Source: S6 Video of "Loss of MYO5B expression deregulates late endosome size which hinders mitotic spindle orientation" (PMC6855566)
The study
The authors knock out MYO5B, which encodes the recycling endosome-associated motor protein myosin Vb, in human intestinal epithelial Caco2 cells using CRISPR-Cas9, and examine mitosis and cell division in these cells. They compare knockout cells with wild-type cells, and knockout cells that contain a large vacuole (diameter over 1 µm) with those that do not.

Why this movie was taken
It is one of the live recordings of mitosis in the knockout cells; the label in the frames reads "MYO5B-/- vacuole(+)". Cells express β-tubulin-GFP (green, microtubules and mitotic spindle) and histone2B-mCherry (red/orange, chromosomes). A white circle, when shown, marks the vacuole. Single panel, x-y view, laser scanning confocal microscope, 40x oil objective; images were collected every 6 to 8 min. The printed clock (h:min:s) runs from 0 to about 8 h 47 min; movie frames can repeat. Scale bar 5 µm.

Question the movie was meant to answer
How does a MYO5B knockout cell containing a large vacuole go through mitosis, and how long does it spend in each stage?

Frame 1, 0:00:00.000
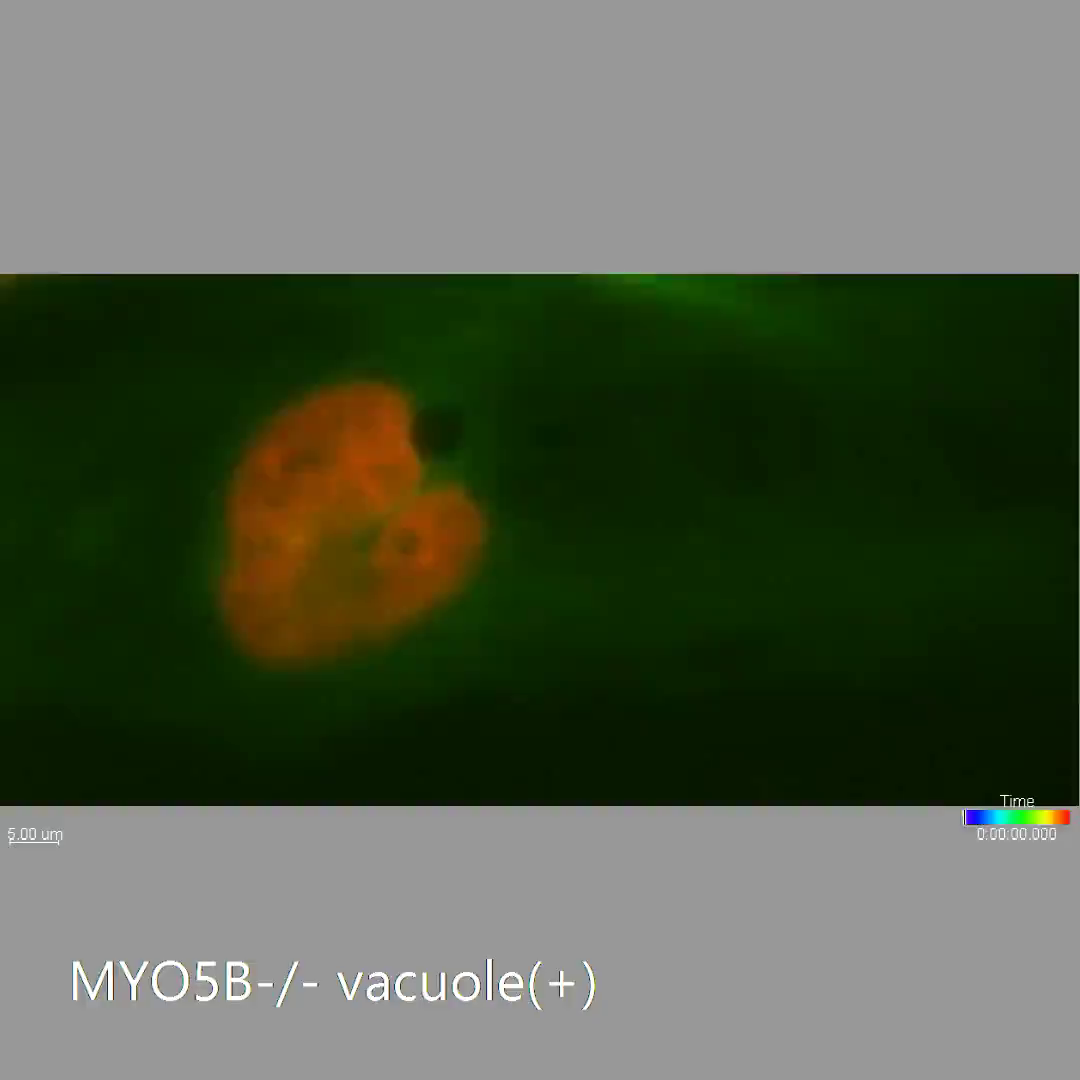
This Caco2 cell, from human intestinal epithelium, is in interphase, with its nuclear contents still enclosed and no spindle assembled. Histone2B-mCherry fills a broad nucleus about 28 by 25 µm with fairly even, decondensed chromatin; the small gaps in it are probably nucleoli. β-tubulin-GFP is spread faintly through the cytoplasm, without bright asters or paired poles, as expected before entry into mitosis.

Myosin Vb normally works on actin, tethering and moving Rab11-positive recycling endosomes that return membrane and proteins to the apical surface. In other work, its loss in enterocytes misplaces this traffic and produces large vacuoles and microvillus inclusions. Here a rounded compartment of roughly 5–6 µm that excludes tubulin and histone lies against the nucleus, and is probably the vacuole. The nucleus is deeply notched just beside it. The vacuole may be pressing on the nuclear envelope, but the notch extends past it, so the lobed shape could also have arisen earlier, for instance from a faulty previous division.

In mitosis this cell must condense its chromosomes, capture them on a bipolar spindle, align them, satisfy the checkpoint and then divide. The recording asks whether a bulky vacuole sharing that space obstructs or delays any of these steps.

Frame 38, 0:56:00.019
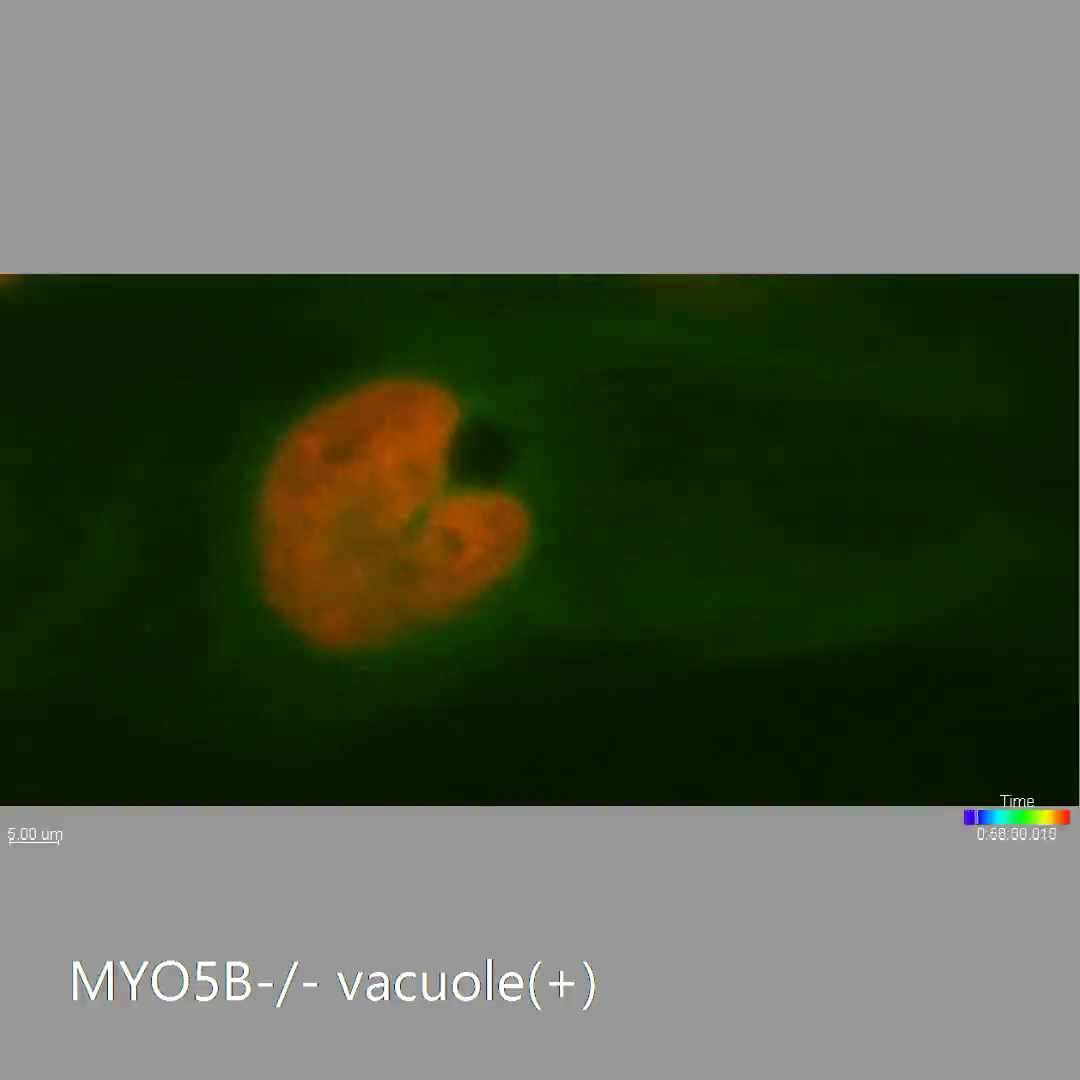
The cell is still in interphase after 56 minutes, but its vacuole appears to be growing and settling into the nuclear notch. The compartment widens gradually from about 5.5 to 7 µm, and the nuclear lobes now border it with a smooth, concave edge. Fusion of misrouted endosomal membrane and fluid uptake could both enlarge it, although a shift of the optical section toward its widest plane would look similar.

The closer fit supports the idea that the vacuole presses on the nucleus, or is at least held against it. The cleft still continues as a narrow slit beyond the vacuole, so pressure alone need not explain the lobed shape. Nucleus and vacuole also move about 4 µm together, which fits mechanical coupling but also drift of the whole cell.

Histone2B-mCherry chromatin stays diffuse, with nucleolus-like gaps, and β-tubulin-GFP forms no bright asters. Neither condensation nor spindle assembly has visibly begun, so this hour does not count toward mitotic duration.

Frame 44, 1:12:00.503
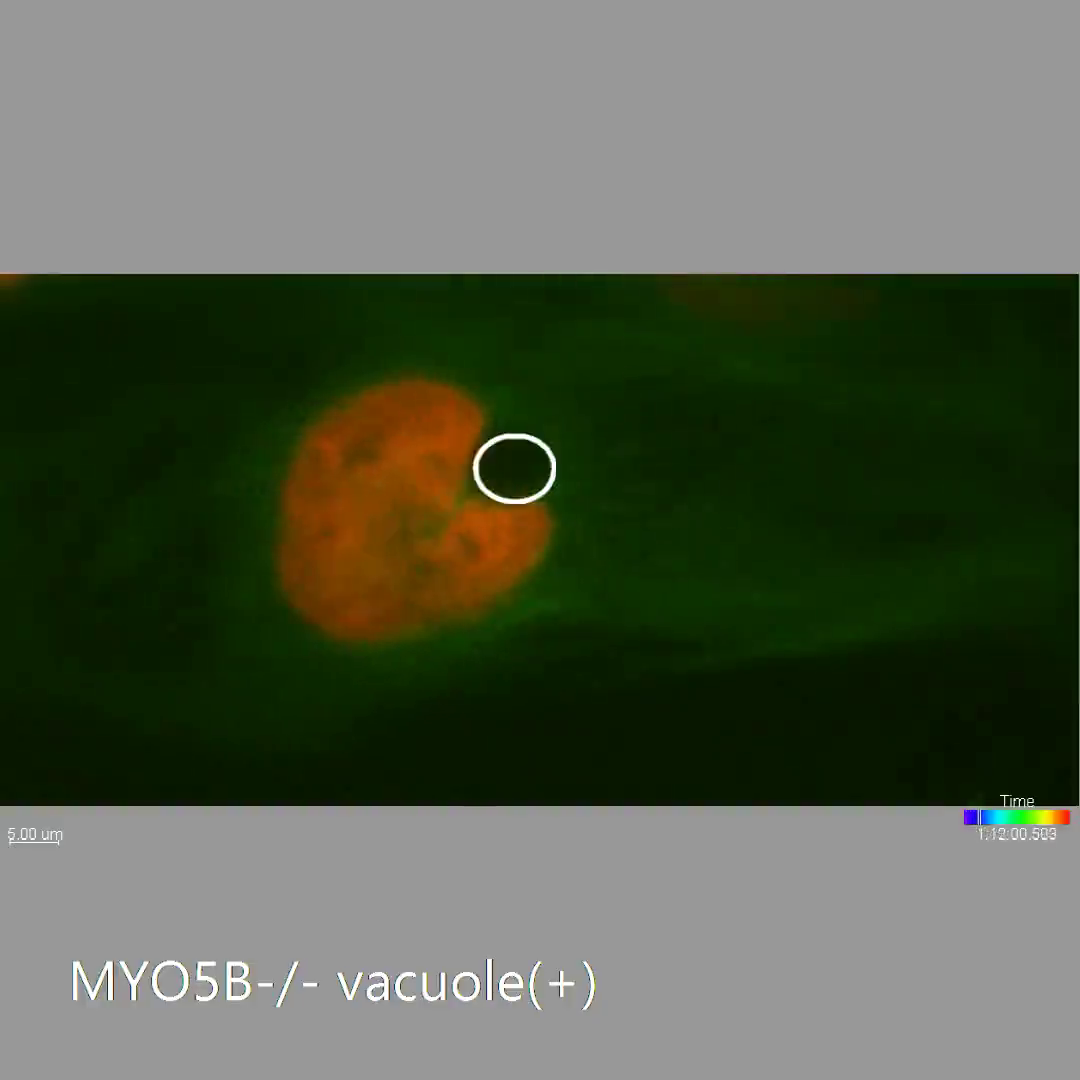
The authors' circle now marks the compartment in the nuclear notch, confirming the earlier identification of it as the vacuole. The cell remains in interphase: its histone2B-mCherry chromatin is still diffuse with nucleolus-like gaps, the nuclear edge is intact, and β-tubulin-GFP shows only a faint cytoplasmic network with no paired asters. The mitotic clock has therefore not started.

The vacuole widens slightly more, to about 7.5 µm, before the circle hides its edge. This would fit continued membrane fusion or fluid uptake, though a change of focal plane could contribute. It travels with the nucleus by roughly 2–3 µm, so the two stay in contact, but this still cannot separate coupling from cell drift.

Meanwhile the narrow slit beyond the vacuole becomes less distinct. A slight tilt of the nucleus would blur it, and a single time point cannot show that the lobes have changed shape; prophase condensation would instead make the chromatin coarser and brighter, which is not visible.

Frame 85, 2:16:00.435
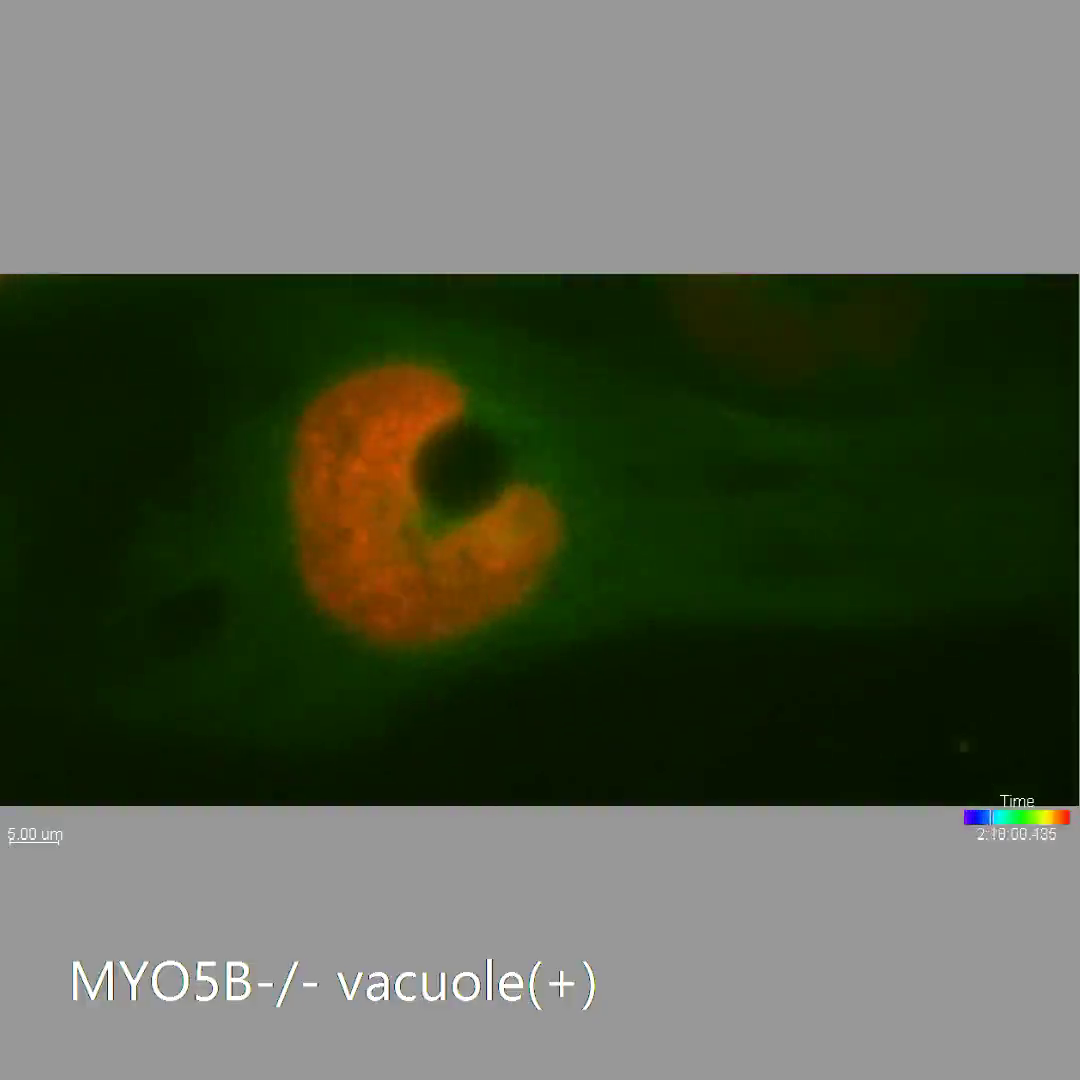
The cell is probably entering early prophase. Its histone2B-mCherry chromatin stays smooth, with nucleolus-like gaps, until about 2:00, then turns coarse and brightly speckled by 2:16, as expected when condensin begins compacting chromosomes. The nuclear edge is still sharp, so the envelope has probably not broken down. β-tubulin-GFP brightens slightly around the nucleus while the long fibres alongside it fade. This fits interphase microtubules being reorganised and the cell starting to retract, but no paired asters are visible yet.

Before this, the vacuole becomes more deeply seated in the nucleus and the notch opens around it, leaving a C-shaped nucleus. The vacuole now measures about 10 µm across, nearly twice its starting diameter, suggesting further growth, although focus may contribute. This close fit strengthens the case for mechanical indentation. The cell is thus starting mitosis with the vacuole intact, beside the chromosomes it must soon align.

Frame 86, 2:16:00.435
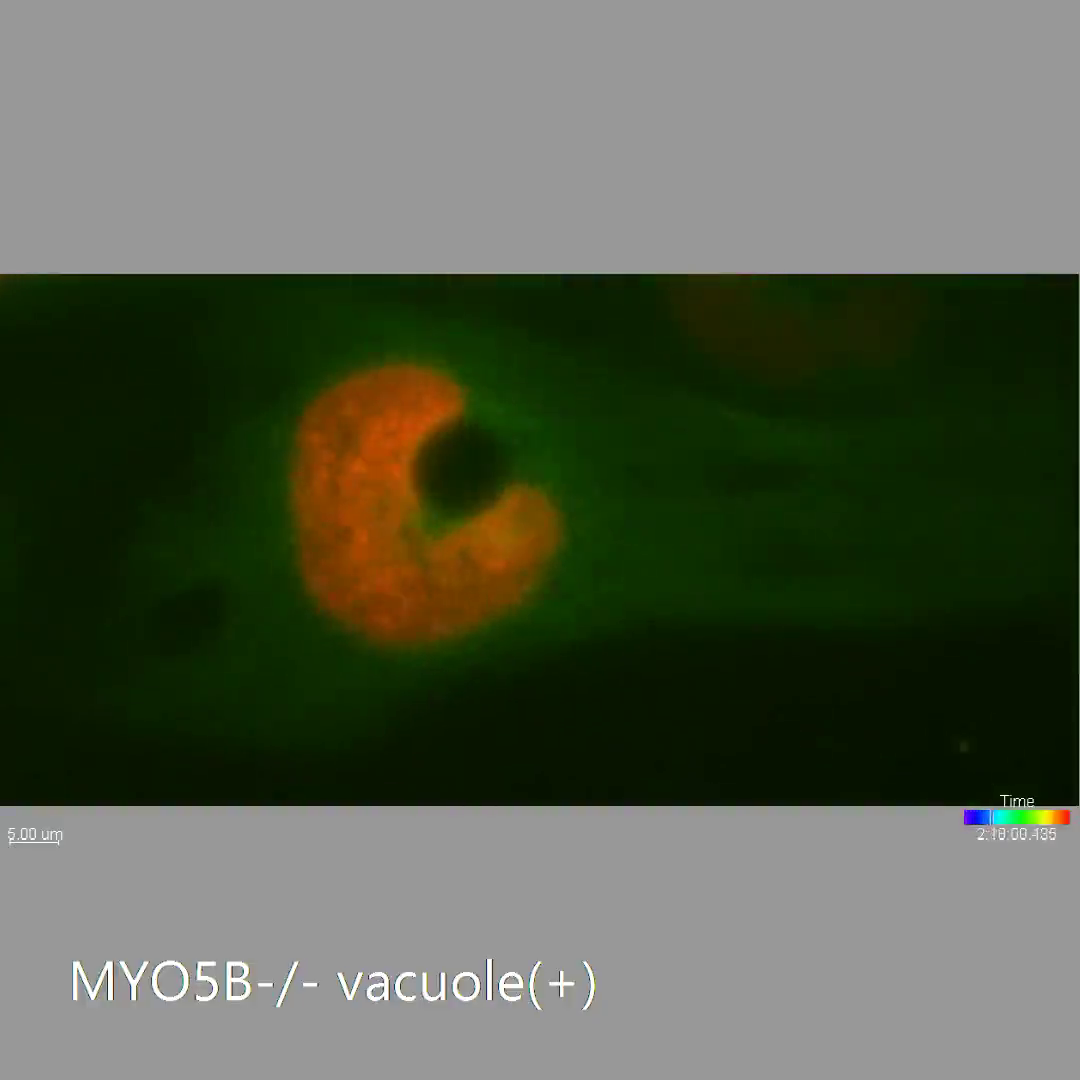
The cell has no biological time to change here: the printed clock stays at 2:16, so this is the same time point shown again, and it adds nothing to the length of prophase. Its state is still probable early prophase, with coarse, speckled histone2B-mCherry chromatin inside a sharply bounded C-shaped nucleus, the vacuole seated in the notch, and β-tubulin-GFP diffuse around the nucleus without paired asters.

The repeat is not independent evidence for condensation, so the prophase call still rests on one acquisition, and a small change of focus could also sharpen chromatin texture. Continued coarsening, followed by loss of the smooth nuclear edge and entry of microtubules among the chromosomes, would confirm it.

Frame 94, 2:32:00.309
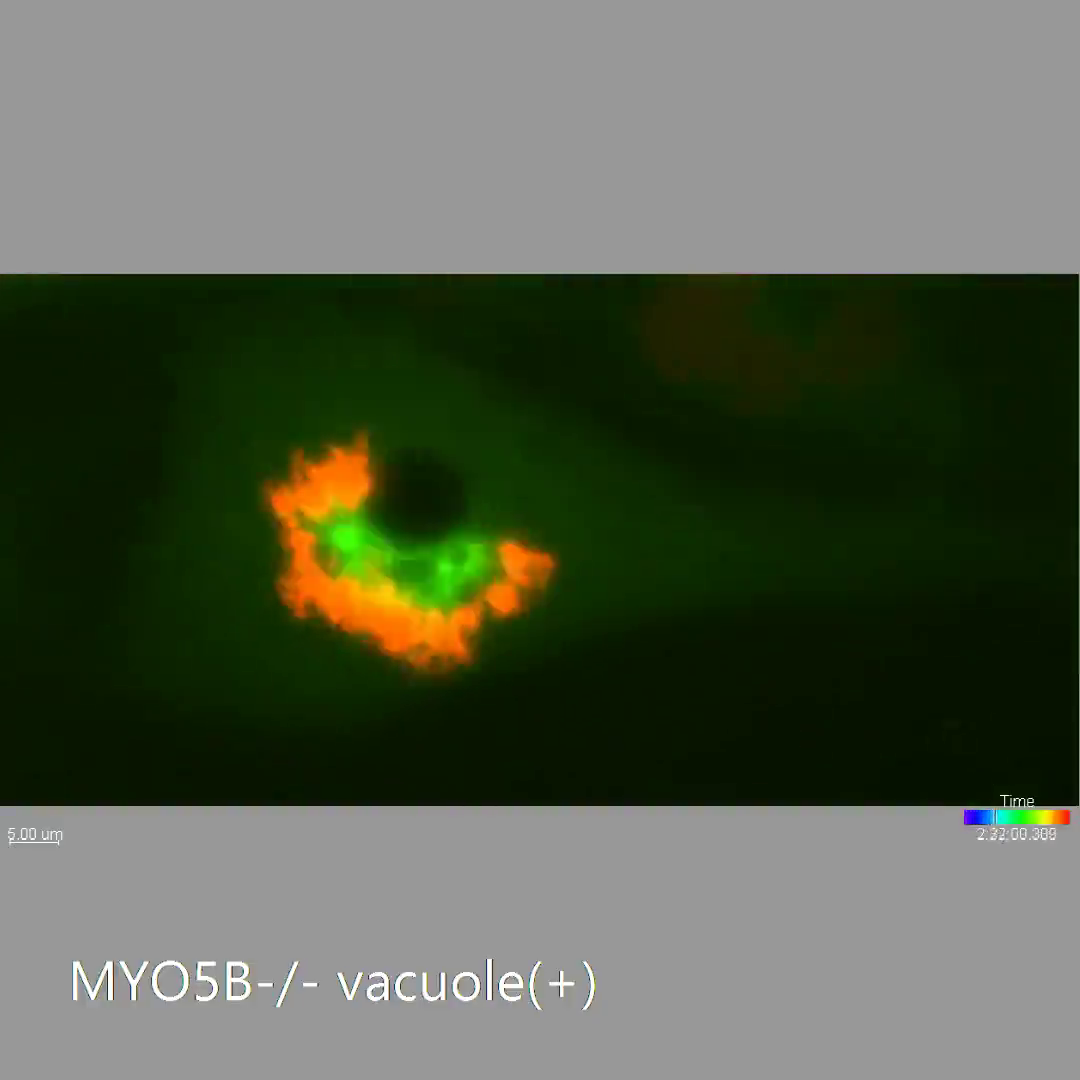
The cell has entered prometaphase, which supports the earlier prophase call. By 2:24 histone2B-mCherry resolves into thick, separate chromosome threads and the smooth nuclear edge is gone, so the envelope probably broke down between 2:16 and 2:24. Bright β-tubulin-GFP first gathers in the notch, against the vacuole, probably at the centrosomes. By 2:32 it forms two main foci about 11 µm apart with microtubules between and around them, probably an early bipolar spindle, although extra poles cannot be excluded in one optical section.

The chromosomes meanwhile draw in from the old nuclear outline into a dense crescent, as expected when kinetochores are captured and motors pull chromosomes toward the spindle. In other cells, early prometaphase chromosomes often ring the spindle; here the vacuole, about 10 µm wide, fills the open side. The crescent may simply inherit the C-shaped nucleus, or the vacuole may be blocking chromosomes there. Entry itself looks fast; whether alignment is delayed remains open.

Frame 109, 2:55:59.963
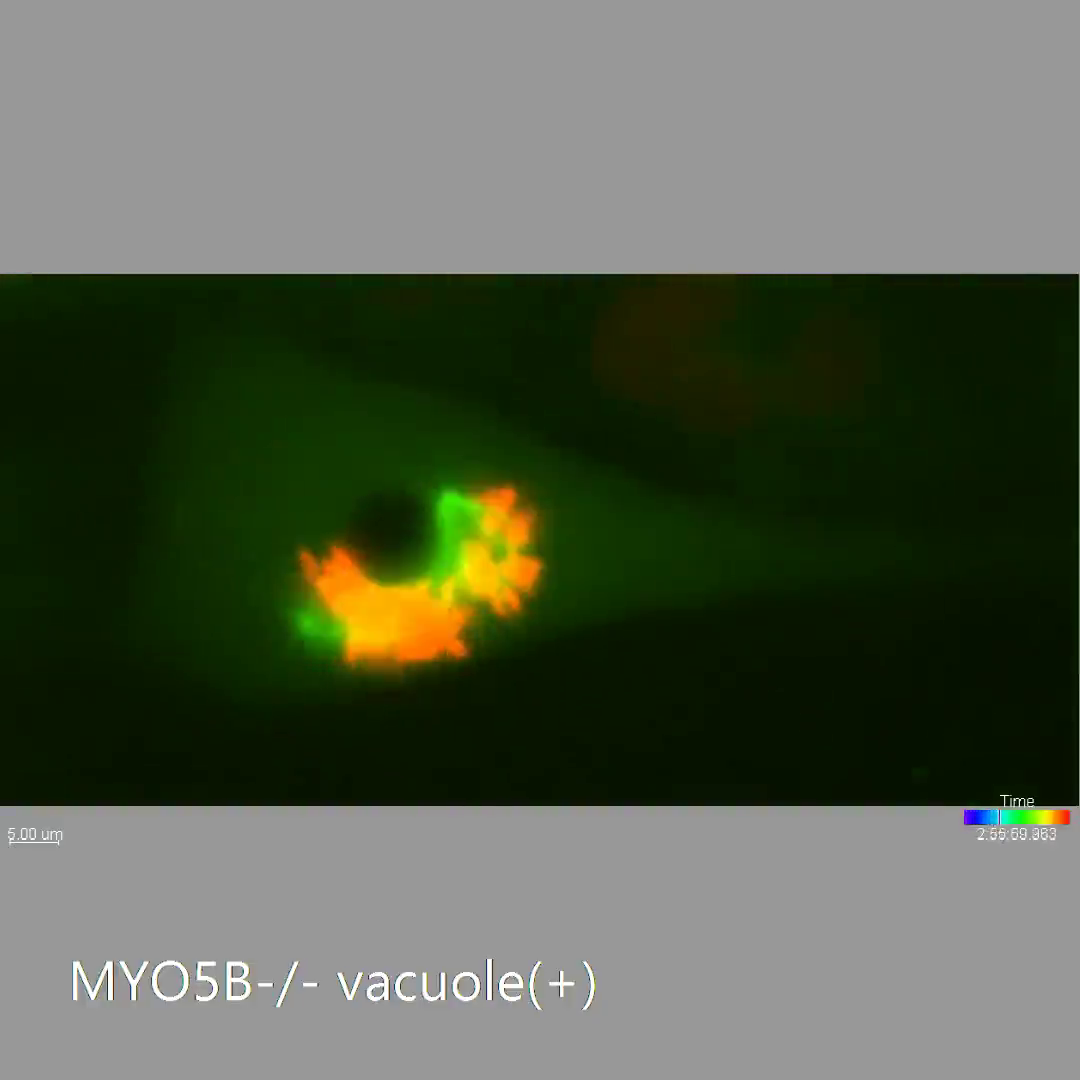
The cell is still in prometaphase, and its spindle is lengthening around the vacuole without gathering the chromosomes into a metaphase plate. By 2:40 β-tubulin-GFP forms a curved band hugging the vacuole, with bundles reaching into the chromosomes. By 2:48 one probable pole has emerged outside the chromosome mass while the other climbs the vacuole's opposite flank. By 2:56 they lie roughly 19 µm apart, and a straight line between them would run through the middle of the vacuole, within 2 µm of its centre. The microtubules instead curve around it, so the vacuole occupies the place where a straight spindle would lie.

The chromosomes shift from the outer side of the tubulin band into the space between these poles, and the larger group now presses against the vacuole. This suggests kinetochore capture is progressing. A smaller, rosette-like group remains beside or beyond the pole on the vacuole's flank, probably uncongressed chromosomes, although a third pole is possible. The vacuole, still nearly 10 µm wide, is probably bending the spindle and may be obstructing congression. Some 32–40 minutes after probable envelope breakdown, continued alignment failure would keep the checkpoint active.

